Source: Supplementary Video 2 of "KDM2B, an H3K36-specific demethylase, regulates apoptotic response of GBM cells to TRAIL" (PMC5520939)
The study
The authors use short-hairpin RNAs (shRNAs) to knock down chromatin-modifying enzymes in human glioblastoma cells, and test how this affects the cells' response to TRAIL, a ligand that can trigger apoptosis. One of the enzymes is KDM2B, a histone H3K36 demethylase.

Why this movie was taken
It is one of a set of four, combining control shRNA or KDM2B shRNA with control medium or TRAIL. This one shows U87MG cells transduced with shRNA against KDM2B and given control medium, without TRAIL, at t=0. Single panel, transmitted light, no fluorescent marker; inverted microscope, x10 air objective, 37 °C, 5% CO2. Images are stated to be one per minute for 23 h (the methods say 24 h); the file holds fewer distinct images (about 366), so the real interval between them is uncertain. No clock is visible; a scale bar is printed at lower right, but its value is hard to read.

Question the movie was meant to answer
How do the shape, number and survival of KDM2B-knockdown cells behave over about a day without TRAIL?

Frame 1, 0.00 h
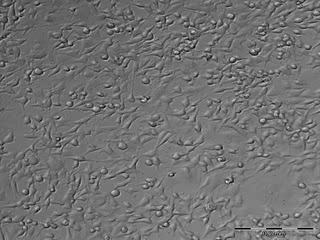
These U87MG glioblastoma cells are living as an adherent, mesenchymal-like population: most are spindle-shaped or carry long tapering processes, the form cells take when actin and focal adhesions hold them stretched on the substrate. They lie at fairly high density, in loose streams and small clumps, with cell-poor ground left between them, notably toward the lower right, so there is still room to migrate and divide.

The shRNA should have lowered KDM2B, which removes methyl groups from histone H3K36 and, in other work, helps Polycomb complexes silence genes, including some that restrain proliferation. Its loss could therefore slow division or shift the balance of pro- and anti-apoptotic proteins. TRAIL would engage death receptors and activate caspase-8; without it, this culture shows what knockdown alone does, although that also needs the control-shRNA movie for comparison.

At the start most cells are spread and apparently viable. Scattered smooth, round cells could be in mitosis, weakly attached or early in dying, which one frame cannot separate. A few compact, highly refractile, irregular bodies, and one granular, lumpy cell near the open area, look more like dead or dying cells, so some death probably preceded filming. Unlabelled optics show shape only, not caspase activity or knockdown level.

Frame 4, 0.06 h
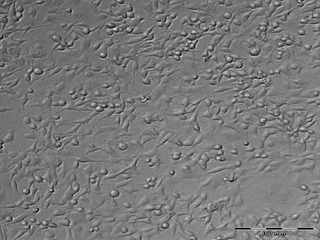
The KDM2B-knockdown cells are alive and cycling. Near the middle of the culture, one of the smooth round cells has become two closely apposed round cells, best explained by cytokinesis. So at least some of the round cells noted earlier were mitotic, and knockdown has not stopped division outright, though this gives no rate. A compact two-lobed cell in the row of round cells looked much the same in the first frame, so its division, if it is one, began before filming.

Actin and adhesions are being remodelled at the same time. Toward the clump at the right, an elongated cell has drawn itself into a small round body, either entering mitosis or detaching. Below it, a round cell has joined or extended a long spindle. Many neighbours have shifted, but the open ground remains largely empty.

The irregular refractile bodies persist, and I see no spreading wave of blebbing or loss. Most of these changes fall between the first two images, which differ about as much as later images do over twice the interval, so somewhat more time may have passed than the four minutes labelled.

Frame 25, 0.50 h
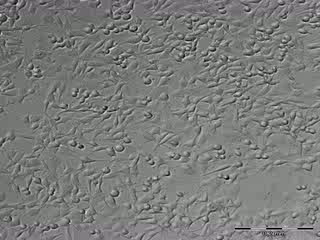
The KDM2B-knockdown population keeps dividing and rearranging, with no net collapse. The isolated round cell at the edge of the open ground holds its shape for about half the interval, then lengthens and splits into two similar rounded cells that stay together: cytokinesis, with adhesion not yet rebuilt. By contrast, the small cell that had just rounded up left of the right-hand clump flattens again within about ten minutes and lies beside a neighbour already there. So its rounding was a brief loss of spreading, not mitosis or lasting detachment. A cell near the centre has newly rounded, perhaps entering mitosis, while two large round cells lower down remain round, so they could be delayed in mitosis, poorly attached or unhealthy.

At upper left, one large round cell becomes lobed and then a cluster of three or so small bodies on the same spot, late in the interval and within about five minutes. Because it breaks up in place, multipolar division or fragmentation is likelier than neighbours gathering.

Spindle cells in the central-right stream slide and realign, probably through actomyosin and adhesion turnover, and a small gap opens above them. The large open area stays mostly empty, so movement is mainly local reshuffling. A few compact dark bodies suggest sporadic death, but compression blurs spread cells and prevents a reliable count.

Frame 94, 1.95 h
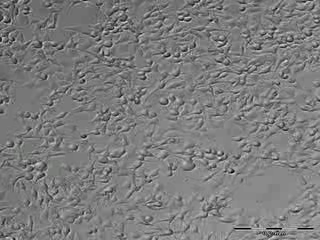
The KDM2B-knockdown culture is redistributing into tighter strands and clumps without general loss of cells, so knockdown alone is not killing it en masse. Cells near the lower edge of the open ground draw together into a compact aggregate, and clearer gaps open at upper left and below the central stream, while the large bare area remains uncolonised. Contractility and cell–cell adhesion probably outweigh outward migration, though weak substrate attachment could also contribute.

The rounded central cell, which I thought might be entering mitosis, stays round and becomes larger and more distinct with no clear cleavage; the small round cell beside it may simply be a neighbour. A second, very large rounded cell appears late, beside the row of round cells. Mitotic delay, polyploidy after failed cytokinesis or swelling before death could each explain them. By contrast, the daughter pair at the edge of the open ground no longer stands out, probably having respread or moved. Isolated compact refractile cells persist, consistent with sporadic death.

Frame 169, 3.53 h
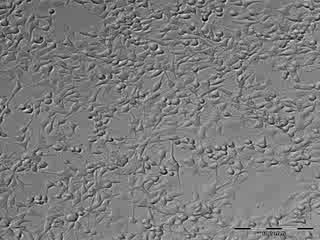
The KDM2B-knockdown cells stay mostly attached and motile, still with no wave of death. The outsized round central cell becomes two-lobed early in the interval, and a pair of smaller round cells then persists there. This probably reflects a completed, perhaps slow, division, since the cell had been round for an hour or more, and it weakens my suggestions of failed cytokinesis or swelling before death. The very large cell by the row of round cells breaks up almost as soon as the interval begins: within about five minutes its smooth outline becomes a lobed group, and two or three compact bodies then stay on the spot for at least half an hour. Division, possibly multipolar, fits better than respreading or collapse, though fragmentation is not excluded.

Beside it, a compact cell elongates into a refractile body, then contracts into a round cell with a smaller body alongside. Unequal division or early apoptotic fragmentation is possible, but I see no clear blebbing. Next to it, another cell stretches into a thin bipolar spindle across the gap, so actin and microtubule-based protrusion and adhesion still work.

Elsewhere, cells keep gathering into strands, and the large open ground stays largely uncolonised.

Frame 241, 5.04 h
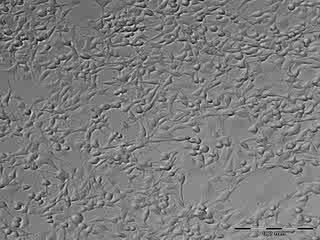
The KDM2B-knockdown cells are still exchanging neighbours and pulling on one another, with no wave of death. Compact cells in the right-hand clump draw into a tight rosette midway, then loosen into a broader, flatter group, so the clump is a reversible contact rather than a pile of dying cells. The row of round cells breaks up, and some cells link toward the clump along the side of the gap.

The large open ground starts to be colonised: its bare area falls by roughly 30%, as spindles advance along its lower and outer side. Its upper edge instead stretches into a thin, curved rim, probably tensioned by actomyosin between adhesions. The bipolar spindle cell travels down the nearby margin, staying elongated. The round cell and small body beside it stop standing out early, as elongated cells occupy the site; respreading is likelier than apoptotic fragmentation, but their identity is uncertain.

At lower left, one outsized round cell stays round throughout without cleaving. Mitotic delay, polyploidy or poor attachment could explain it. The upper-left gap narrows while another opens below it, so space is redistributed there even as bare ground shrinks overall.

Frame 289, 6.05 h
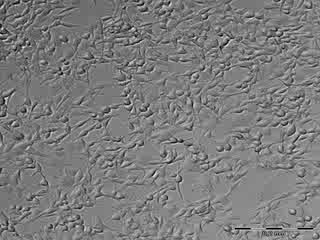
The KDM2B-knockdown cells keep switching between rounded, clumped and spread states, with no general detachment or death. The aggregate beneath the open ground stays compact at first, then loosens into a bundle of aligned spindles, showing that these cells can still re-establish polarity and adhesion.

The outsized round cell at lower left lasts to just past the midpoint, about two hours after it rounded up, then gives way within about ten minutes to a cluster of four or more smaller rounded bodies on the same spot. Delayed, multipolar division would fit, as would fragmentation; the speed and place make neighbours gathering less likely, but no cleavage furrow is resolved.

Along the open ground, the bipolar cell stops making obvious progress: its body rounds up while a long tail remains, probably through cortical contraction with a residual adhesion. Two rounded cells in the gap above stay paired but do not respread.

Cells extend across one gap in the upper-right stream while others widen, especially left of centre. Bare ground as a whole hardly changes, so traction that opens gaps and migration that fills them are about in balance here.

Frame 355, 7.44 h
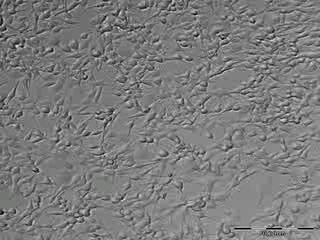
The KDM2B-knockdown stream is under tension and opening like a net, while most cells stay attached. In the upper-right stream, a small gap widens into a lens, mainly in the second half of the interval, as neighbouring cells draw into long, taut cords along its edges. Actomyosin pulling through persistent cell–cell and substrate contacts probably does this; no dying cells are seen vacating the gap.

Beside the right-hand clump, a teardrop-shaped cell rounds up early, becomes conspicuously large, stays round past the midpoint, then is no longer recognisable. Mitosis followed by respreading would fit, but no daughters are resolved, so detachment or collapse remains possible.

Near the centre, cells condense into a dark, slender bundle, then give way to a ragged cluster of small bodies: loosening contacts or local fragmentation. The tailed cell beside the open ground loses its distinct long tail as spread cells occupy its site, so its rounding was probably not death. The open ground remains largely uncolonised.

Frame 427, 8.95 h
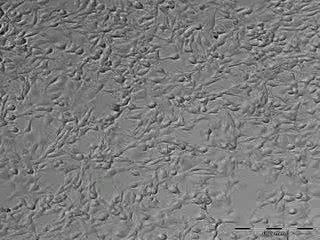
The KDM2B-knockdown stream is repairing one of its own gaps, so the tension that opened it was reversible. The lens in the upper-right stream stays open, bounded by taut cords, for about half the interval, then narrows until aligned spindles almost bridge it. Cells probably slide and extend along the cords, with traction relaxing; I see no burst of division filling the space. Above it, cells meanwhile gather into a compact rosette.

Near the centre, the ragged cluster is succeeded by an arched strand of elongated cells, which favours loosened contacts over the fragmentation I had considered. Left of centre, cells line a gap as a curved cord. Just past the midpoint a dark, compact, lumpy body arrives beside it within a few minutes and persists; no cell there first darkens or shrinks, so a detached cell or clump settling from the medium is likelier than contraction or death in place.

A small dark cell alone in the central gap ends with tapered processes, probably still adherent. The large open ground loses a further quarter or so of its bare area as cells spread in from its sides, leaving about half of what was bare in the first hours. No wave of death appears.

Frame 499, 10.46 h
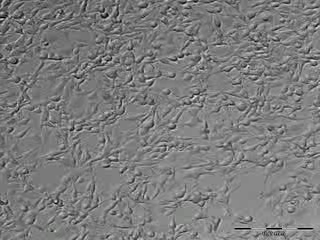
The KDM2B-knockdown cells are again condensing into cords, with gaps opening between them and no general loss of cells. Left of centre, scattered spindles align and draw together into a thick arc over roughly the first two-thirds of the interval. A second cord forms above it, bordering a clearer upper-left gap, while at lower left a bare patch gains a smooth, curved rim and then persists. Such rims suggest actomyosin tension carried along linked cells, as in the earlier lens.

The dark body on the left-of-centre cord does not travel with it: the cord pulls away, while the body blurs, sharpens again and shifts about in the gap, and is still faintly there at the end. It is therefore not a contracted part of the cord. A loosely held or floating clump, probably dead or dying, fits best, with compression adding to the changes in sharpness.

Near the centre, a rounded cell gains a tail, sits beside a second body, then gives way to more spread cells. Division or simple contact could explain this. A large rounded cell also appears late in the central-right stream, without visible cleavage. The large open ground holds at about half its early bare extent.

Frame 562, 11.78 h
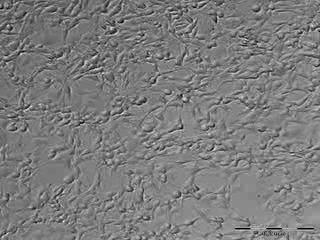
The KDM2B-knockdown cells still complete mitosis nearly half a day into the recording. In the upper-right stream, an elongated cell rounds up within the first third of the interval, stays round for about 0.6 h, then becomes two small, adjoining bodies, best explained by cytokinesis. By contrast, a round cell near the centre keeps its shape and position throughout, more than twice as long, without cleaving; delayed mitosis or weak attachment could explain that. The large rounded cell seen late last time in the central-right stream loses its distinct outline early, with no daughters resolved.

In the central gap, a tailed cell becomes L-shaped, holding a long, thin process to the cluster above; actomyosin tension between separated adhesions probably maintains it. A nearby column of cells stretches, then shortens into a rounded group.

Left of centre, the thick arc loosens and a smooth-rimmed gap opens beside it. Late on, spindles fan in and partly refill it, so migration still counters traction. No wave of death appears, and the large open ground, at a little under half its early bare extent, is slowly being filled.

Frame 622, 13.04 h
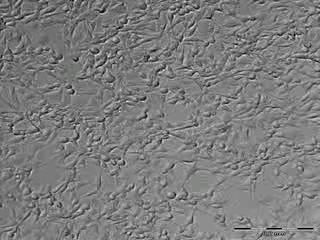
The KDM2B-knockdown cells are still entering and finishing division while the network around them re-tensions. At upper left, a tailed cell rounds up in the gap within the first half of the interval, stays round, then becomes two touching bodies that persist: cytokinesis is the best explanation. A smaller, dark round cell also appears alone in the neighbouring gap and does not respread; weak attachment or early death would fit as well as mitosis.

The L-shaped cell in the central gap loses its upward process early and straightens into a taut spindle, joined by a second to make a V at one anchor point. Releasing one adhesion probably let actomyosin pull the cell along the remaining axis.

The round central cell remains uncleaved, strengthening the case for mitotic delay or poor attachment over normal mitosis. Another enlarges beside the open ground, without cleavage. Along that ground's upper margin, cells form a strand that partly encloses a smaller gap, so some colonisation is occurring. No wave of death appears.

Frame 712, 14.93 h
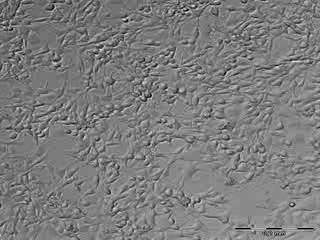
The KDM2B-knockdown cells are condensing into a cord that feeds a cluster at its end, still without a wave of death. Left of centre, loosely overlapping cells line up within the first third of the interval into a thin diagonal chain, which then persists. Rounded cells gather at its central end in the second half, forming a compact rosette. Traction along linked cells probably draws them together; local mitotic rounding could contribute, but no cleavage is resolved. At right, another group tightens past the midpoint and then loosens.

A large rounded cell above the chain stays in place and ends with short, spiky processes, so it is still attached; neither division nor blebbing is evident. The daughter pair at upper left stops being recognisable early, consistent with respreading or separation.

Single round bodies appear abruptly in the open ground, one past the midpoint and another, more refractile, near the end, which shifts by more than its own width within minutes before settling. Drifting detached cells, possibly dying, are likelier than migrants. The open ground widens slightly, though it is still only a little over half as bare as in the first hours.

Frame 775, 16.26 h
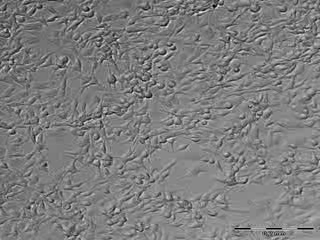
The KDM2B-knockdown cells are still dividing while traction reshapes the network. In the smaller gap bordering the open ground, a rounded cell stands out by about a third of the interval, enlarges, then after about half an hour of rounding is replaced by two small adjoining bodies that persist to the end; cytokinesis is the best explanation. Around them that gap widens as its rim cells draw back, so division is not filling that space as fast as contraction clears it. The large open ground does the opposite, losing about a third of its remaining bare area as cells along its upper margin move in.

The rosette at the end of the diagonal chain packs tightest past the midpoint, then loosens, again showing reversible contacts. A gap below it opens in the first half and is later partly bridged by spindle cells extending across it.

The large rounded cell above the chain stays anchored by thin processes and uncleaved. Another remains round at upper left for at least the second half. Mitotic delay, polyploidy or poor spreading remain possible. The refractile body in the open ground loses its bright ring before mid-interval and flattens in place, and a stretched cell then occupies the spot. It may have reattached, or been covered by a neighbour, rather than floated off. I see no wave of death.

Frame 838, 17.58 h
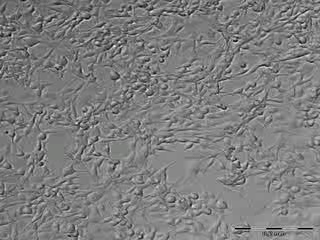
The KDM2B-knockdown cells are turning loose contacts into aligned, load-bearing strands, with most cells still attached. In the right-hand clump, rounded cells stay packed while a chain below them tightens from about mid-interval. By the end, much of the clump has drawn out into parallel spindles along it, probably as traction through linked cells orients their actin and adhesions. Above it, cords tauten around an angular gap, and spindles along the open ground's upper margin become more parallel.

A tailed cell left of the clump loses its tail before the midpoint and becomes a small, two-lobed dark body that persists. Division is possible, but its compactness also fits shrinkage in early death. A round cell isolated between the upper cords never cleaves or respreads, and the large one above the diagonal chain also remains uncleaved.

Along the open ground's lower edge, two large rounded cells become prominent in the second half, perhaps entering mitosis. No wave of death appears.

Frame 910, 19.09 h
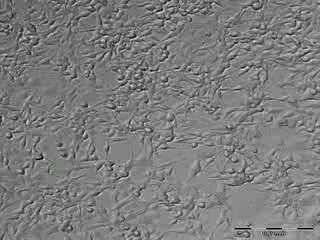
The KDM2B-knockdown cells are releasing tension in one part of the network and building it in another. The upper-right cords break up into shorter, spread cells that partly cover the ground between them. Lower in that stream, a cell pushes out a thin process that lengthens past mid-interval until it nearly bridges to the right-hand group, then shortens and curves. Adhesion at its tip probably held it briefly under actomyosin tension. Below it, a clearer gap opens and stays.

The two-lobed dark body left of the clump stretches out early and then stops standing out, weakening my early-death reading. Of the two large rounded cells beside the open ground, one flattens late without resolved daughters, while the other stays rounded beside a spiky, spread neighbour, so long rounding continues in one of them. Spindles now encroach on that ground, which loses about a quarter of its remaining bare area. In the left-hand gap, a dark round body appears by mid-interval and ends as two close bodies: division or a second arrival. A coiled body appears abruptly in the gap beside the right-hand group, probably a detached cell that has drifted in. No wave of death appears.

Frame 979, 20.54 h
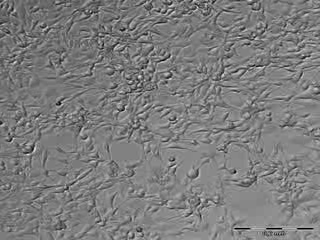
The KDM2B-knockdown cells are still rounding up, probably for mitosis, while traction opens holes in the network around them. In the central-lower gap, a flat, tapered cell gradually gathers into a large round body, first with tails at both ends, then with only a thin process toward its neighbours. Slow cortical contraction that leaves residual adhesions fits mitotic entry, although no cleavage follows yet and partial detachment remains possible.

Next to it, the group of cells beside the right-hand clump becomes an arch around a clear hole, mostly after mid-interval, probably as tensioned rim cells pull back. A small dark round body ends on its lower edge, and another appears late in the central gap; rounding, weak attachment or early death could explain either.

The paired bodies in the left-hand gap are lost early without visible respreading, favouring drifting cells over division. The coiled body beside the right-hand group instead flattens over about the first third, and an elongated cell takes its place, so it may have reattached and spread. Left of centre, a compact cell ends with a long process, so it is still adherent. No wave of death appears.

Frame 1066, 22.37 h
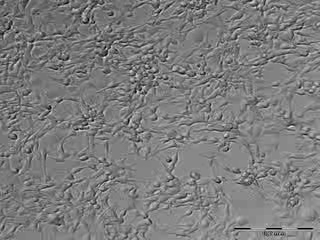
The KDM2B-knockdown cells remain contractile and mostly attached as the recording nears its end, still with no wave of death. The large rounded cell in the central-lower gap first loses its remaining process, stays round to about a third of the interval, then gives way to smaller rounded bodies, ending as a compact two-lobed form. This supports the mitotic entry I suggested, but neighbours crowd in from below and no cleavage is resolved, so division remains probable only.

The small dark body in the gap above stays beside a tapered cell that stretches into a Y-shaped anchor between the gap's margins, so it is not simply drifting. The dark body beside the right-hand clump draws out a tail after mid-interval, favouring live adhesion over early death. The clump itself tightens into a rosette, while the arch beside it loses its inner side and its hole merges with the central gap.

Left of centre, the cell with a long process anchors one end of a new lens-shaped gap, consistent with tension pulling neighbours apart.

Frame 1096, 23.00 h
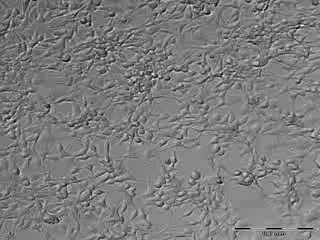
The KDM2B-knockdown cells end the recording still attached and contractile, with no wave of death. Beneath the rounded central cluster, a gap clears within the first third of the interval and keeps a taut, arched rim, as expected if actomyosin tension runs through linked cells. Beside the cluster, several elongated cells shorten by mid-interval into a persistent chain of rounded bodies; contraction is likelier than simultaneous mitosis, since no cleavage is seen.

The two-lobed form in the central-lower gap resolves into two touching round bodies, the upper one ending larger. A daughter pair is still possible, but the unequal sizes leave division unproven. The anchored cell above it shortens but keeps its dark companion. At lower left, a dark, compact body that has stayed in that neighbourhood for about five hours ends as a granular oval. It is probably a dead cell or tight clump held in place, not a new death.

Over the day, these cells moved, rounded and sometimes divided, while losses looked sporadic, and the large open ground lost more than half of its bare area. Whether knockdown altered any rate needs the control-shRNA movie, and TRAIL sensitivity the treated ones.

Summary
U87MG cells pull on the substrate and on each other, probably through actomyosin and adhesions, so the culture behaves as a mobile, tensioned network. At 0 h the KDM2B-knockdown cells were mostly spread spindles in loose streams, with scattered round cells. From about 2 h they gathered into strands and clumps while gaps opened between them. Contacts were reversible: a clump tightened and loosened by 5.04 h, and a lens-shaped gap opened by 7.44 h and was nearly bridged by 8.95 h. By 17.58 h long parallel cords crossed the culture, and these partly broke up by 19.09 h. Round cells gave way to adjoining pairs, best explained by division, early on (0.06–0.50 h), at about 2.1 h, and again by 11.78, 13.04 and 16.26 h; the three late ones stayed round for only about 0.5–0.6 h first. Other round cells stayed uncleaved for hours. The lower-right open ground kept its size until about 3.5 h, lost about half its bare area by 8.95 h, then fluctuated and ended at about 40%. At 23.00 h the cells were still mostly attached, in a clumped network with new central gaps.

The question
The movie answers it partly. Shape is clearest: cells remained mostly spindle-shaped and attached, switching between spread, rounded and clustered forms (compare 0.00, 10.46, 17.58 and 23.00 h). Survival is answered at population level: no frame shows mass blebbing, shrinkage or detachment. The companion movie of knockdown cells given TRAIL shows what such death looks like here: dark, shrunken clumps by about 5 h and mostly small round bodies at the end. Knockdown without TRAIL therefore did not kill most cells within this recording. Sporadic deaths are likely but unproven. Number is weakly answered: bare ground roughly halved and some cells divided, but spreading alone could cover ground, and overlap, compression and movement across the field edges prevent counting. The control-shRNA movie without TRAIL also shows attached cells, which clump more strongly and leave more bare ground by the end. With one field each and different starting arrangements and contrast, this is no measure of a knockdown effect.

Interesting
First, some large round cells stayed uncleaved for hours, such as the central one (round through at least 10.46–14.9 h) and the anchored one above the diagonal chain (about 12.6–18 h), against about half an hour for the late dividing cells. A few outsized round cells instead broke up in place into three or more bodies (by 0.50 and 6.05 h, perhaps also just after 1.95 h). Mitotic delay, polyploidy with multipolar division, poor spreading or fragmentation could explain these. I am fairly sure they persist, unsure why. In patient-derived glioblastoma cells, KDM2B loss causes DNA damage, raises p21 and impairs entry into S phase [PMC5830623], but nothing here reports those. H2B-fluorescent tracking, phospho-H3 staining and DNA content, against control shRNA and a KDM2B rescue, would test this.

Second, cells repeatedly condensed into cords bordering gaps that opened and partly closed. Because control-shRNA cells condense too, into even denser clumps, this is probably a general habit of these U87MG cultures rather than a result of knockdown. I am confident of the pattern, less so of the mechanism. Low-dose blebbistatin or ROCK inhibition, traction microscopy and N-cadherin blocking would test it.

Third, the lower-right ground was filled in bursts, mainly at 3.5–9 h, and never closed, while bare ground grew late in the control-shRNA field. Knockdown might favour spreading over clumping, or the starting density and pattern of the two fields may simply differ; confidence is low. Matched plating on uniform fibronectin, with cell tracking and a wound assay in both shRNA lines, would separate them.

